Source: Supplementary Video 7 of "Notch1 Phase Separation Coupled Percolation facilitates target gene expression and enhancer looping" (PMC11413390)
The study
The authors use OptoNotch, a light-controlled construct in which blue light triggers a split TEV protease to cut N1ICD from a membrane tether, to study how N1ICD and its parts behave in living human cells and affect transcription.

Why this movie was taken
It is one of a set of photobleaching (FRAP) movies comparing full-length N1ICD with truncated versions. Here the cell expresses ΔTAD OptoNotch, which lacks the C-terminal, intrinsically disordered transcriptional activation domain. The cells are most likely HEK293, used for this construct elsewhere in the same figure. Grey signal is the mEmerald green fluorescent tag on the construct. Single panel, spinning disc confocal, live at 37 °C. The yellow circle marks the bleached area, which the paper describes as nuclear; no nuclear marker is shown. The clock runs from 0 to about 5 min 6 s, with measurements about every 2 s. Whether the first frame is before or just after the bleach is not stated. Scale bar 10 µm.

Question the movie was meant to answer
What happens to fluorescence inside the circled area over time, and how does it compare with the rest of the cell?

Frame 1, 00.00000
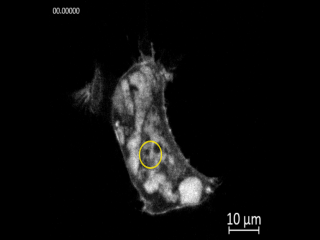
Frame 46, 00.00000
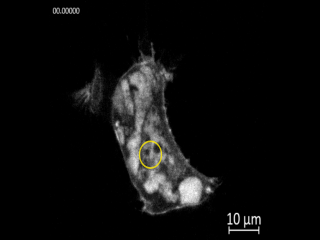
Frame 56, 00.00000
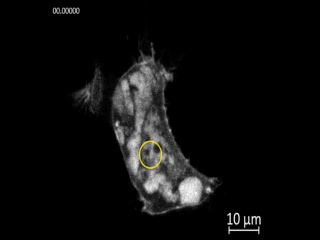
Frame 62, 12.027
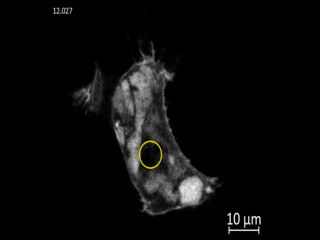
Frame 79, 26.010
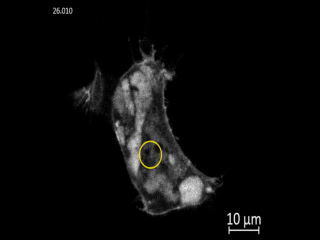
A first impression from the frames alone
Bleaching one spot sorts the interior into two exchange domains inside one cell outline. Seen: the circled pool, the lobed body below it and, more slowly, the round body share the loss and end at roughly 56-70% of their starting signal. The long body touching the circle and the bodies at the far end stay near 90-95%. The split does not follow distance from the laser. A thin seam, emptier than both sides, follows the split beside the long body and is present before bleaching. Inference: the truncated N1ICD sits in at least two poorly connected domains. They could be two nuclei or separate nuclear lobes, nucleus versus cytoplasm, or two overlapping cells. A boundary between two labelled cells would be expected to show bright membrane, so a dark seam argues somewhat against overlapping cells. The background treats the area simply as nuclear, which does not explain this layout.

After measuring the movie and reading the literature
One bleached spot reveals separate pools in cell
In one cell, bleaching one small spot dims a whole teardrop-shaped region and two bright bodies connected to it, while bright bodies right beside the spot hardly change for five minutes, so the protein there sits in at least two poorly connected pools whose identity is untested.

What cannot be tested comes first: there is no DNA, envelope or membrane marker, no z-stack and no reverse bleach, so what divides this cell is unknown. What is seen is one bleach in one delta-TAD cell.

This Notch1 fragment lacks its disordered tail and forms no foci, so a bleach can report which regions are connected. The file opens with one frozen pre-bleach picture; the bleach appears at frame 62. The ratio map shows a sharp-sided teardrop rather than a halo. At 4-6 um from the circle centre, the long body keeps 0.95 of its signal while areas above and below keep 0.52-0.56. The step is about 1 um wide, and the pre-bleach image is dimmer there than on both sides in 14 of 14 sampled rows.

Timing agrees. The circle refills with tau 12 s but stops at 0.55; the lobed body reaches 0.65. The round body starts at 0.94 and drains to 0.69 with tau 37 s, as a chamber behind a narrow opening would. The long body refills its small dip in about 7 s and then stays flat. Against perfect separation, the pool side still creeps up by 0.013-0.016 per minute, and the right-hand edge is graded.

Movie 8, another construct, gives a partial repeat in 1 of 1 cell. The bleached body drops to 0.60 at once, the upper body drains from 0.92 to about 0.65 after registration, and the top-middle body stays at 0.95-1.00. At one matched distance they read 0.74 and 0.96. The bright central blob is saturated and proves nothing; the left body sags late to 0.85. Movie 2 shows only a graded local hole, 0 of 1.

Identity is inference. Several nuclei or nuclear lobes fit best (about 50%). Nucleus against cytoplasm (28%) and overlapping cells (17%) remain. The seam is dimmer than the labelled cell rim in 10 of 14 rows but not in 4, so overlap is only mildly disfavoured.

The paper does not describe separate pools in the text, figures or supplements read. It reports a 95% mobile fraction without naming a reference region. Here the circle ends at 0.92 of the lobed body but 0.63 of the long body, so the reference matters; this does not show the published value is wrong.

Photobleaching maps of compartments are established, PMC3557157 being the nearest opened. What remains is one clear new example with one partial repeat, useful mainly as a caution about normalising FRAP.

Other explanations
(1) Nucleus versus cytoplasm, with nuclear pores as the barrier. For: pore-limited exchange is known to delay loss across the envelope; pocketed, irregular pool; graded right edge. Against: bright round and lobed bodies belong to the pool, and dim right-hand cytoplasm stays about 0.94 early. About 28%. 
(2) Two overlapping or apposed cells. For: almost no exchange, one long seam; in 4 of 14 rows the seam is as bright as or brighter than the right rim. Against: the construct marks cell edges, yet the seam is dimmer than the rim in 10 of 14 rows and never brighter than both flanks (0 of 14); a tilted contact could hide. About 17%. 
(3) Laser halo without barriers: rejected as main cause (0.95 vs 0.52-0.56 at equal distance; round body keeps losing signal afterwards). It likely explains the brief 0.82 dip in the long body. 
(4) Protein bound in the spared bodies: long body refills its dip in about 7 s, but that dip is small. About 5%. 
(5) Acquisition fading, drift, saturation: rejected; the step is in the first post-bleach frame and spared bodies stay flat to 160 s.

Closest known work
Nearest: PMC3557157 (opened): pixel maps of GFP loss locate diffusion barriers, and nuclear loss lags cytoplasmic loss because of nuclear pores. Same: body-wise loss revealing compartments. Differs: repeated bleaching, plain GFP, nucleus versus cytoplasm. PMC5780497 (opened): models loss with a jump at the nuclear membrane and measures permeability; same principle, different protein and geometry. PMC13674738 (opened): N1ICD condensates in 293T, cites this group's FRAP, no bleach mapping in the passages read. PMC9269098, PMC4206862, PMC11455965 (not opened): nuclear and cytoplasmic FRAP or FLIP. What is left as new: only that a Notch1 fragment shows such separate pools in this one cell, with a slowly draining side body. No close match found for lobes or several nuclei, in a limited search.

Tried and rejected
Laser-distance explanation; fading, saturation; drift. Movie 2 was first mapped with the wrong bleach frame, redone. Movie 8's central blob was dropped as a control because it is saturated. Late unregistered maps and the failed upper-pool fit are not used. The earlier hour-scale exchange limit is withdrawn: it needed unknown volumes, and the pool side still rises slightly. The claim that the seam is always darker than membrane is narrowed to 10 of 14 rows.

